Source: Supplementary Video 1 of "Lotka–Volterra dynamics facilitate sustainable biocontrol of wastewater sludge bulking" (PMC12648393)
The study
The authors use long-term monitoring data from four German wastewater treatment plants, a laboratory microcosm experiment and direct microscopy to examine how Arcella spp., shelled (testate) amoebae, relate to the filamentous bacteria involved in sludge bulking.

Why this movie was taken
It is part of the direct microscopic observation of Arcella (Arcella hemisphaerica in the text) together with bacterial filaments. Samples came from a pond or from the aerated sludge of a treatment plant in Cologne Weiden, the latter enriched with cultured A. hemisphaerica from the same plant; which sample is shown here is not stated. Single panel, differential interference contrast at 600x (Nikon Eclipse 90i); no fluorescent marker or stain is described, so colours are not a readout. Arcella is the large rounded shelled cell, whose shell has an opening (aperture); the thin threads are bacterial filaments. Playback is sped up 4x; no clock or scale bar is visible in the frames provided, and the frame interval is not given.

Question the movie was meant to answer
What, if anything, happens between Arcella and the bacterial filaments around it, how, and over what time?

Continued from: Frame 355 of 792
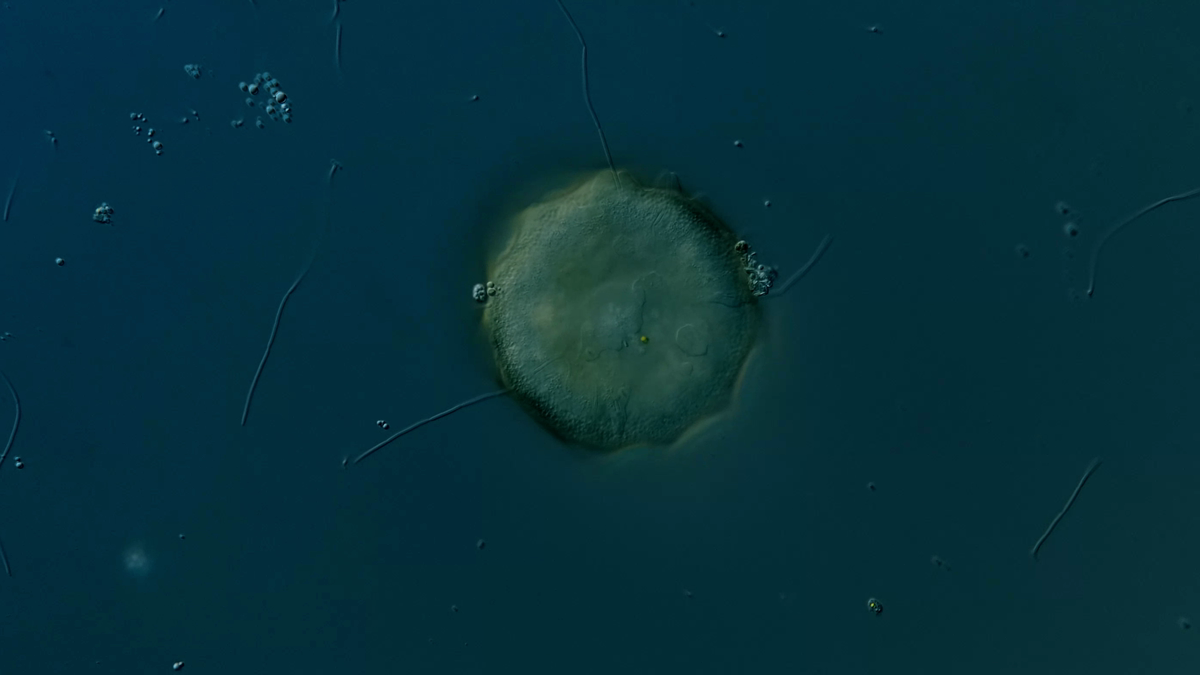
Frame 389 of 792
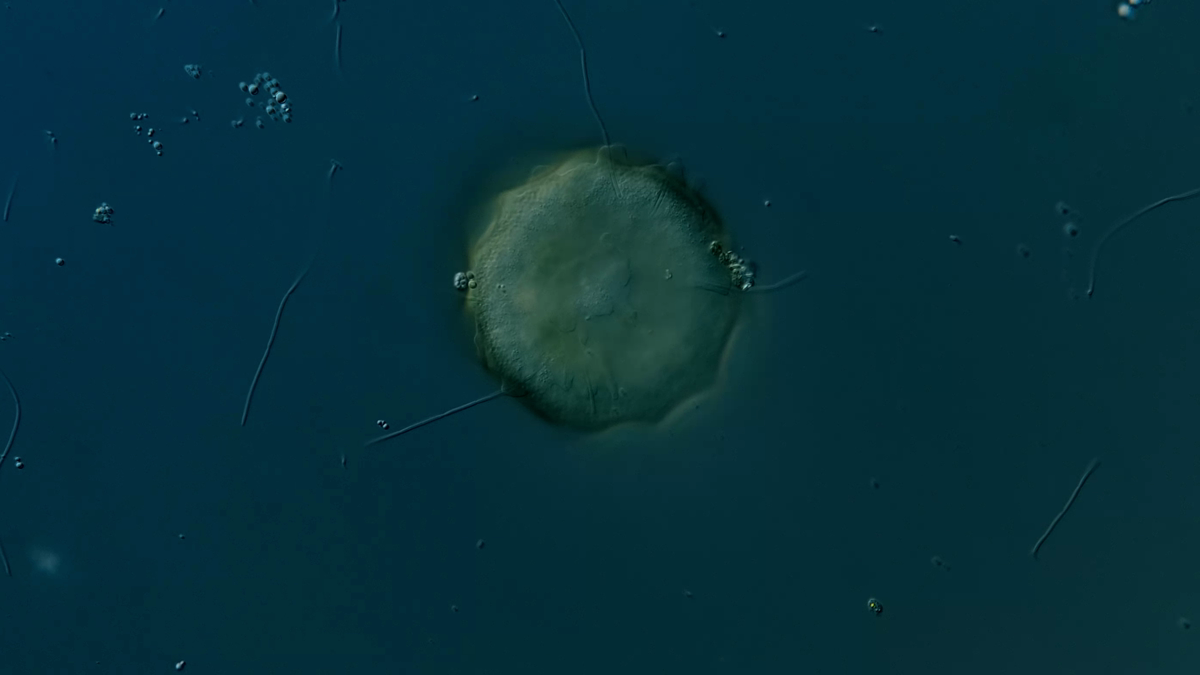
The Arcella cell is now pulling in the flank filament, the clearest traction in this interval. Its free end had stayed fixed beside a small particle that was already lying there; now it slides away from that particle toward the cell by a little under a tenth of a shell diameter. Because the shell is moving roughly the same distance partly the other way, overrunning alone cannot explain this. Pseudopodia probably grip the hidden part and contract beneath the shell.

The filament beside the granule clump swings and retreats further, and fine lines run inward from its base, either its hidden portion or taut cytoplasmic strands. At the newly met leading filament, a small lobe gathers around the contact, possibly the start of a grip, but the outer thread stays still while the rim covers it. Beneath the trailing margin, short processes line up side by side, and a thread protrudes from one of them, so handling goes on there out of sight of the rim.

Inside, the rounded body turns ragged and disappears while other structures sharpen, so a focus shift probably contributes, though a changing vacuole is possible. No filament is seen entering a vacuole.

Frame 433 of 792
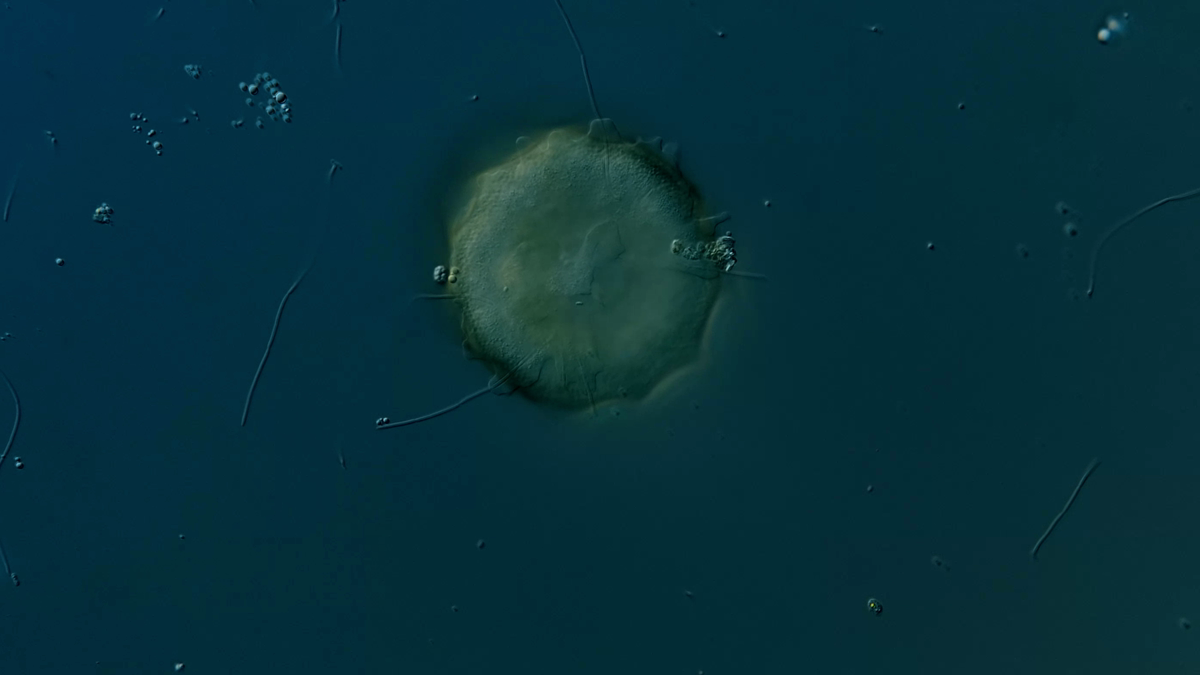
The Arcella cell keeps creeping, by about a tenth of its diameter, while pulling material under its rim from two sides. Beside the granule clump, the filament's free end travels further than the shell, and the clump stretches into a tongue reaching inward under or across the rim. Both probably follow the same pull, from contracting pseudopodia below. The flank filament's end also slides in past its stationary granule, but it now bows, so the pull there is uneven or partly sideways, and lobes gather at its base.

At the leading filament, the small lobe becomes a blunt cone around the contact. The outer thread stays still, so this is grip or anchorage, without visible reeling.

On the side opposite the clump, a short straight thread gradually emerges beyond the rim. It may be the pulled filament passing under the cell, which would mean transport without ingestion, or another filament coming into focus. The central pale body changes outline, but no filament is seen entering a vacuole.

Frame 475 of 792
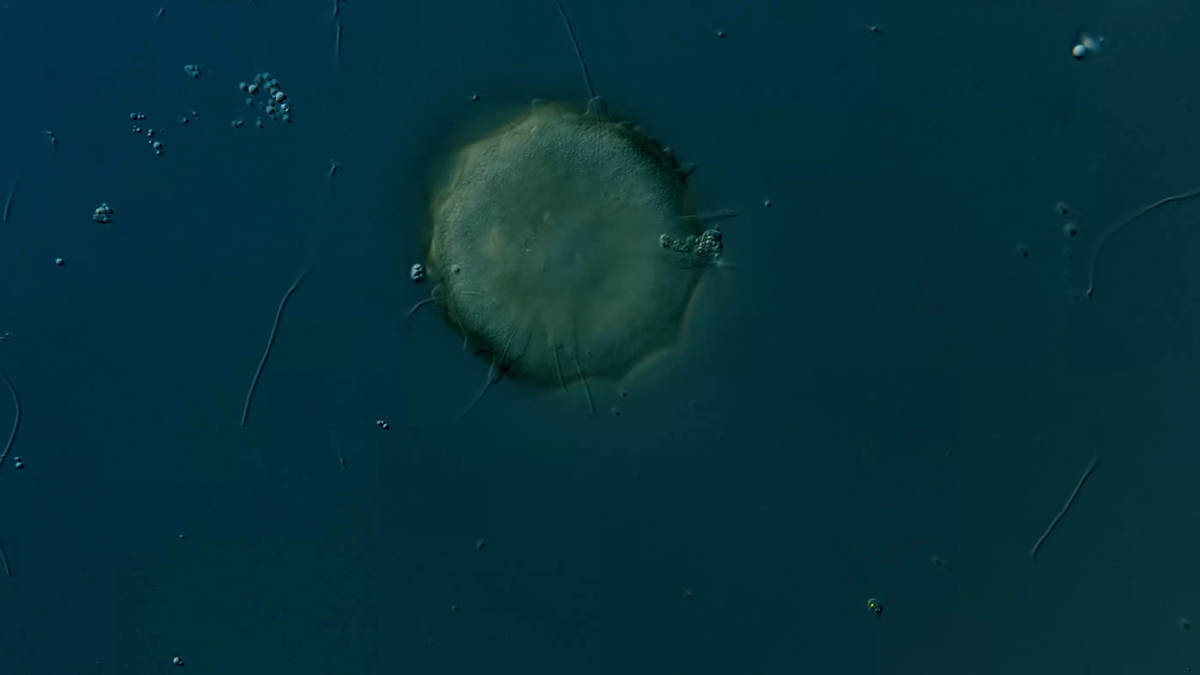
The Arcella cell makes its sharpest change yet to the flank filament. The thread first straightens, then its free end slides in from the stationary granule, and soon afterwards it swings abruptly toward the cell, leaving less than half its length visible. That sequence fits a pull building up in contracting pseudopodia and then a sudden slip or release, since fine lines run inward from its base. The remaining stub fades outward, so tilting accounts for part of the lost length.

Beside the granule clump, the filament's outer end almost vanishes, while a nearby lobe is drawn into a thin spike as the shell moves off by about a tenth of its diameter, suggesting its tip is anchored. At the leading filament, the cone advances with the rim along an unmoving thread, so there is still no reeling there.

The short thread opposite the clump moves with the shell and bends into a hook, so it is flexible and probably held. The central pale body fades, perhaps through focus, and engulfment remains unseen.

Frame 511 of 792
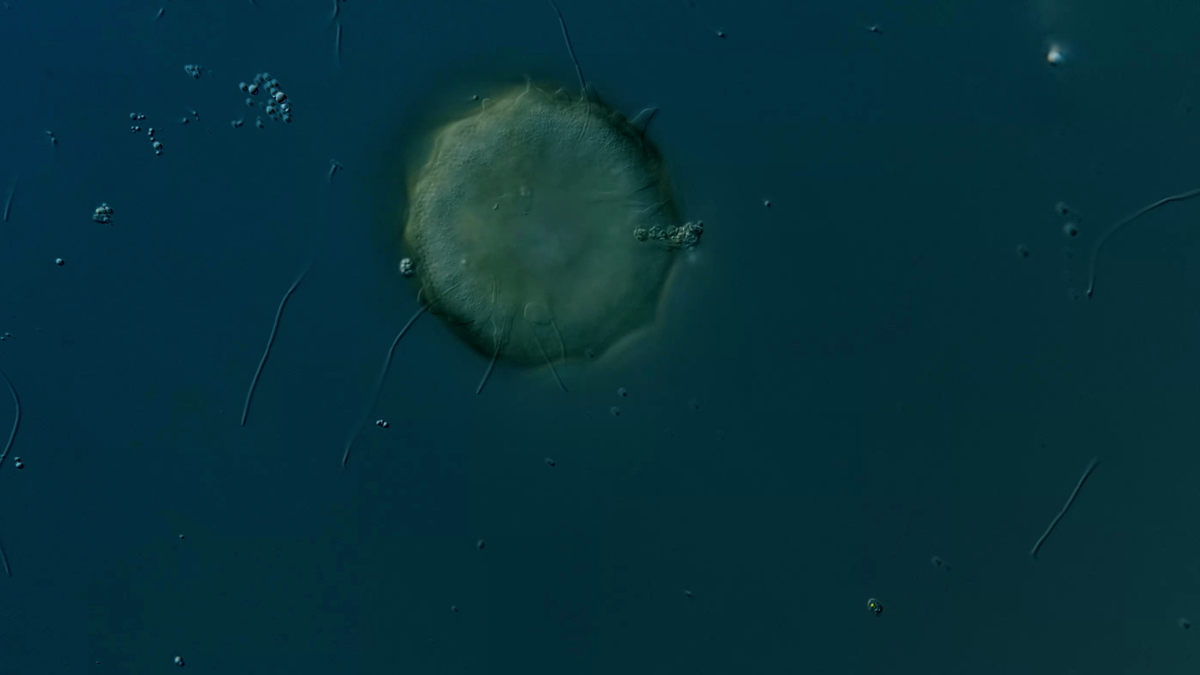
The Arcella cell keeps crawling, by about an eighth of its diameter, while losing one grip and winning another at its rear. Two short threads, uncovered as the rim withdrew, are each held at the inner end by a process beneath the shell. Early in the interval one swings aside and goes faint while its process rounds up into a blunt body, so that grip has probably slipped; its outer tip never moves. The other thread's tip had also been fixed, but now moves inward farther than the shell, so it is being reeled in.

On the side opposite the clump, the hooked thread straightens and lengthens quickly to more than half a shell diameter. Its far end comes to lie on a small particle that has not moved throughout, and its outer part sharpens last. It was probably standing upright, attached to the substrate there, and has been tilted into focus, which weakens my idea that the filament beside the clump passed underneath.

The flank stub sharpens but stays short. Beside the clump, the last visible filament disappears as the granules narrow into a tongue, consistent with traction from below. At the front, one lobe enlarges into a broad, pointed pseudopod while the cone on the leading filament is largely lost beneath the rim.

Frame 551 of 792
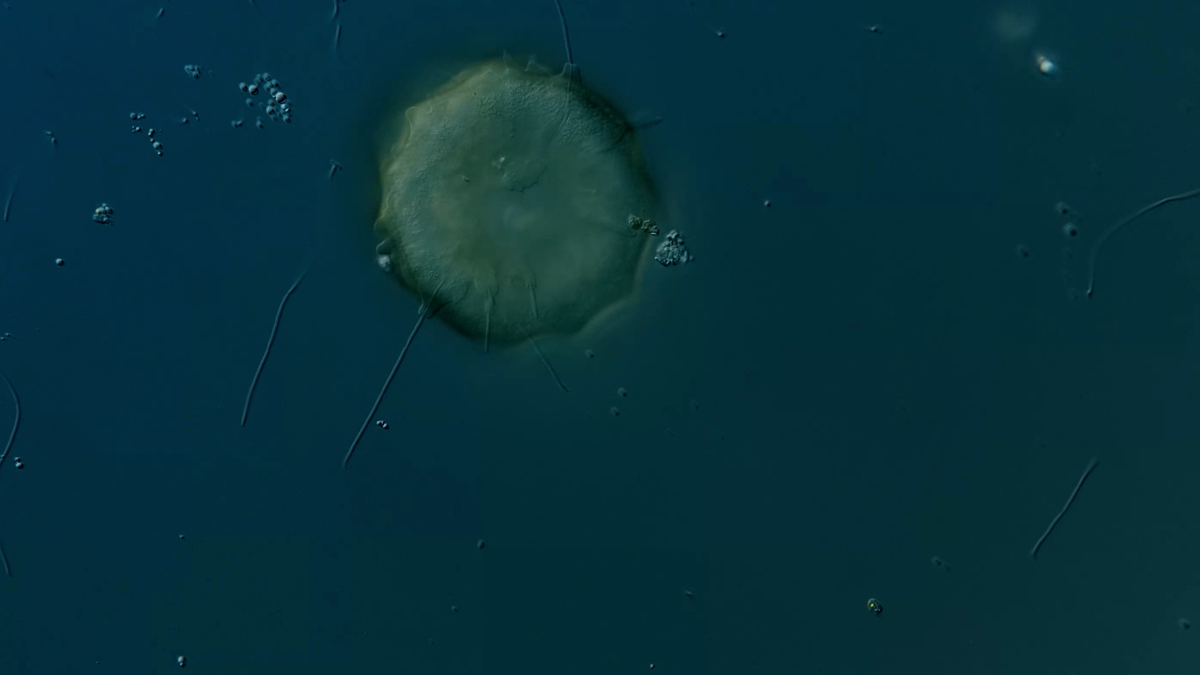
The Arcella cell keeps crawling, by about an eighth of its diameter, while some of its grips hold and others give way. The granule tongue had been stretched under the rim; now its outer part recoils within the first third of the interval and rounds into a separate clump, while a small piece travels on with the shell. That recoil fits tension being released, supporting the earlier inference of pull from beneath.

At the rear, the thread that was being reeled in now lies wholly beneath the shell with its outer end visible there, and its blunt process reshapes into a split-tipped sleeve around its inner end. The thread that had slackened keeps its tip fixed and more of it emerges as the rim withdraws, so it is being left behind. The flank stub's tip moves inward further than the shell, roughly halving what protrudes.

Opposite the clump, the long thread straightens and small lobes gather at its base, but its far end and exposed length barely change. It is probably held taut without being reeled in, although better focus also sharpens it. The broad pseudopod thins into a slender process as the shell moves off, as if anchored at its tip, while a small lobe forms around the leading filament's base. Entry into a vacuole remains unseen.

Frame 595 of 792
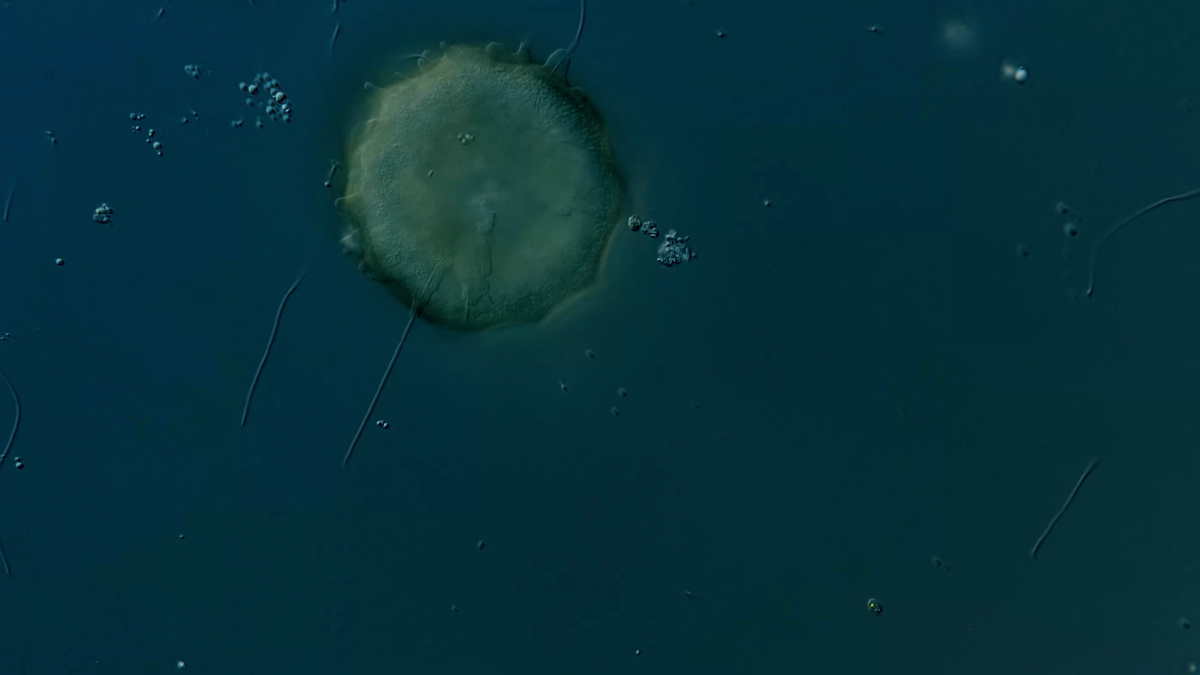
The Arcella cell gives its clearest view yet of a filament being wrapped and moved toward the aperture. The thread already drawn beneath the shell can be followed between a split-tipped sleeve at its inner end and its own free outer end. The sleeve slides outward along it until little or nothing protrudes, while inward the process lengthens toward a pale central body that sharpens. Closing over the trailing end in this way would let the cell take in a thread too stiff to pull directly into a vacuole; sealing into a vacuole is not seen.

The thread outside the rim, which had lost its grip, vanishes within a few frames early on, leaving a short blurred particle at its fixed tip. It probably sprang upright about that attached end and left the plane of focus, so it was not captured.

Other contacts differ. The long thread opposite the clump keeps its far end fixed, so it is held at most. The small granule piece is left behind as the rim withdraws, so its grip was released, and the slender process disappears, probably retracted. At the front, new rounded lobes emerge as the shell advances about an eighth of its diameter; several curve around the leading filament's base while it bends, suggesting active handling.

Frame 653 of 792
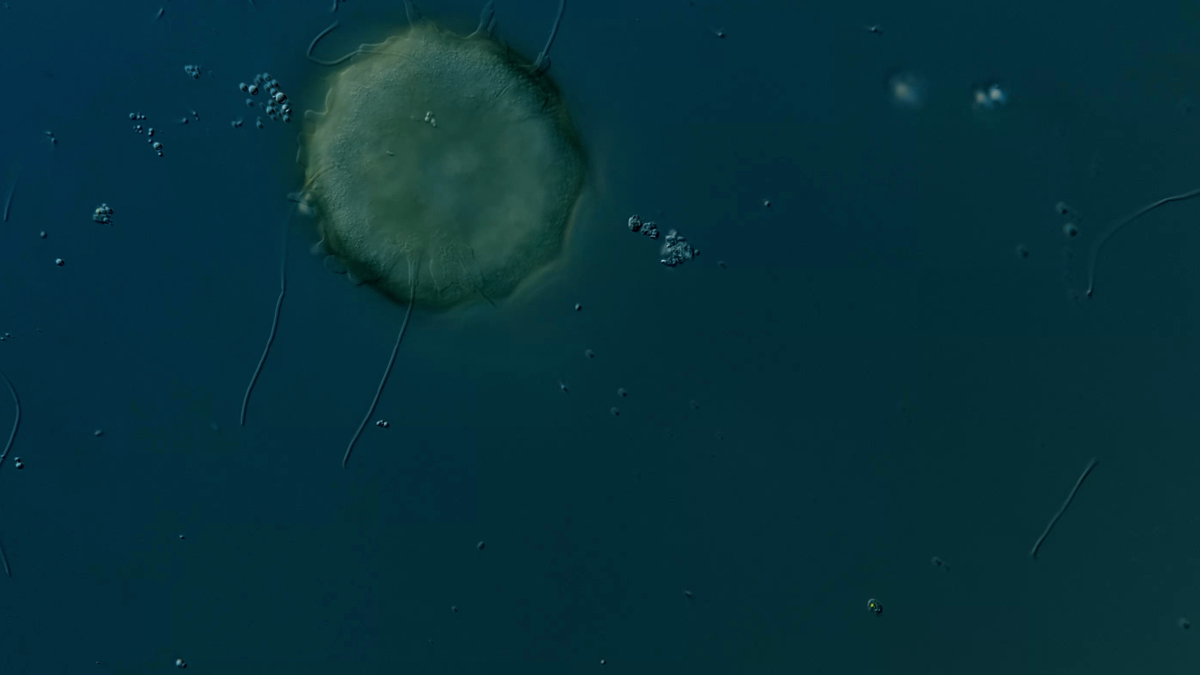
The Arcella cell gives its most ingestion-like sequence so far. The process that had wrapped the thread beneath the shell reaches a pale central body, then its line shortens from the outer end, leaving a widening gap to the rim. From the side of the former granule clump, a second process with a rounded knob at its outer end retracts inward and merges with the pale central bodies. Both are what sleeves loaded with filament would do if cytoplasm were carrying their contents to the aperture. Line and pale bodies then fade together, so a focus shift probably explains their final loss, and closure into a vacuole is not seen.

The shell advances by about a sixth of its diameter and meets more threads. A free filament beside the cell stays fixed at its far end while marginal lobes catch it and the rim advances over its near end. At the front, a thread that had lain nearby is bent into a loop, with its inner part running beneath the rim, so it is probably being pulled by a pseudopod. The leading filament straightens and shifts sideways with the cell, suggesting a firmer grip. The long thread opposite the clump bows while its far end stays put, so the tension I inferred there was at most temporary.

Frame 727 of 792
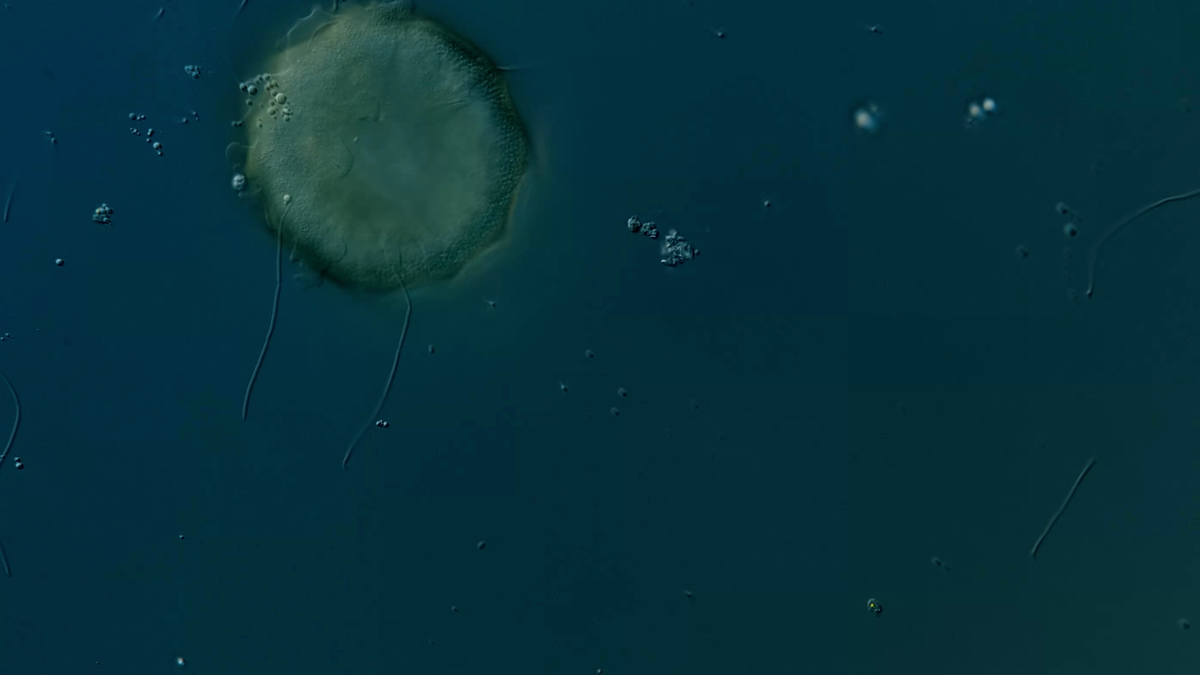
The Arcella cell creeps on at its usual pace, by about a fifth of its diameter in this longer interval, and runs over much of what it meets instead of seizing it all. The shell slides across the granule cluster, which hardly moves, yet a rounded particle at the rim travels with it, probably held by a lobe. The neighbouring free filament also stays nearly fixed as the rim covers it. Its near end lies on a particle that does not move with the cell, so it is probably stuck to the substrate; a bead then marks the filament at the rim, and the stretch beyond fades under cytoplasm. Contact is clear there, but not reeling.

Other grips are active. The long thread kinks and straightens repeatedly while its far end stays fixed, fitting intermittent pulling and slackening at its base. The loop at the front tightens and goes under the rim. The leading filament, now on the far side of the front, swings sharply sideways, then blurs from its outer end, so tilting explains at least part of its shortening.

A short thread between the long one and the rear rim keeps its tip fixed as the rim withdraws; its base then slips and it vanishes, leaving a particle at the tip. As in frame 595, it probably sprang upright about an attached end after a lost grip. Engulfment remains unseen.

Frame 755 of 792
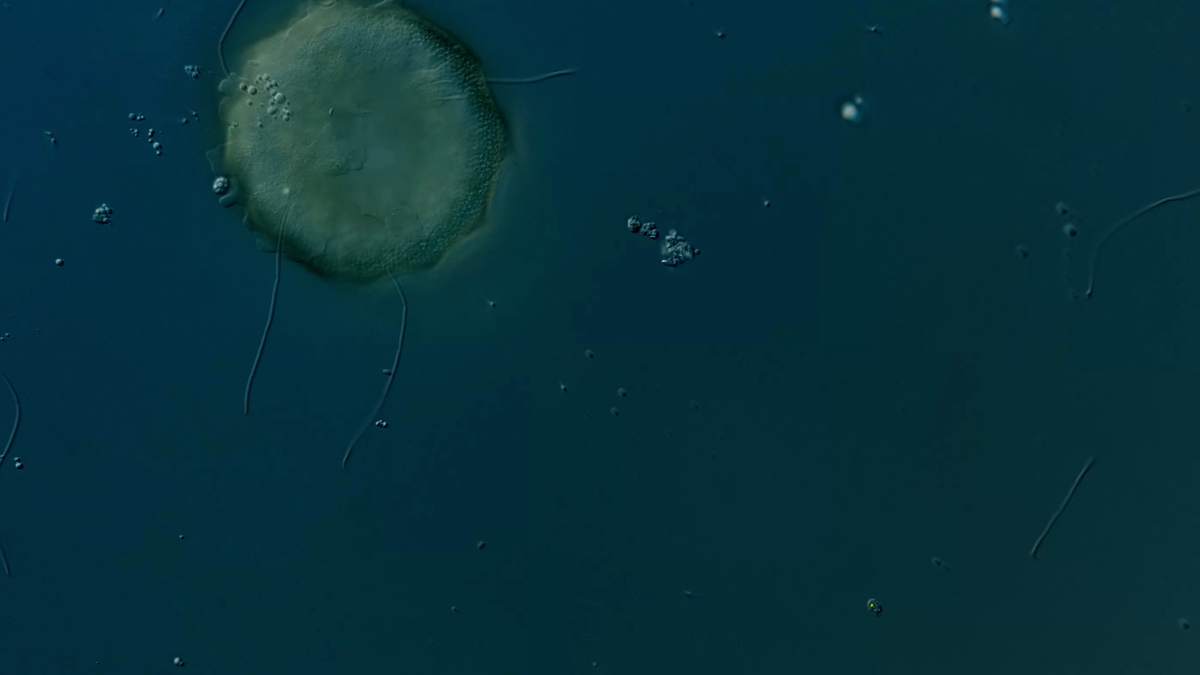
The Arcella cell keeps creeping, by about a twelfth of its diameter, and may be starting to pull the free filament it had merely overrun. Both the beaded end beneath the shell and the outer end shift inward by about a fiftieth of a shell diameter, while nearby granules stay put, so weak traction from pseudopodia is plausible. The rounded particle still travels with the rim.

Other contacts remain holds at most. The long thread bends at its moving base with its far end fixed. The leading filament, which had swung to the trailing side and faded, sharpens again to its former look, so its fading was tilt and not capture; fine lines under the rim show that it is still held. A thread also reappears against the front rim, probably the one that had been looped there, now ending near the granule cluster.

A ciliate about three-quarters of a shell diameter long darts past without touching the Arcella, showing how much faster ciliary swimming is than amoeboid crawling. A loose particle pair is displaced after it passes, whereas filaments barely respond, suggesting that they are held by the substrate or the cell. Engulfment remains unseen.

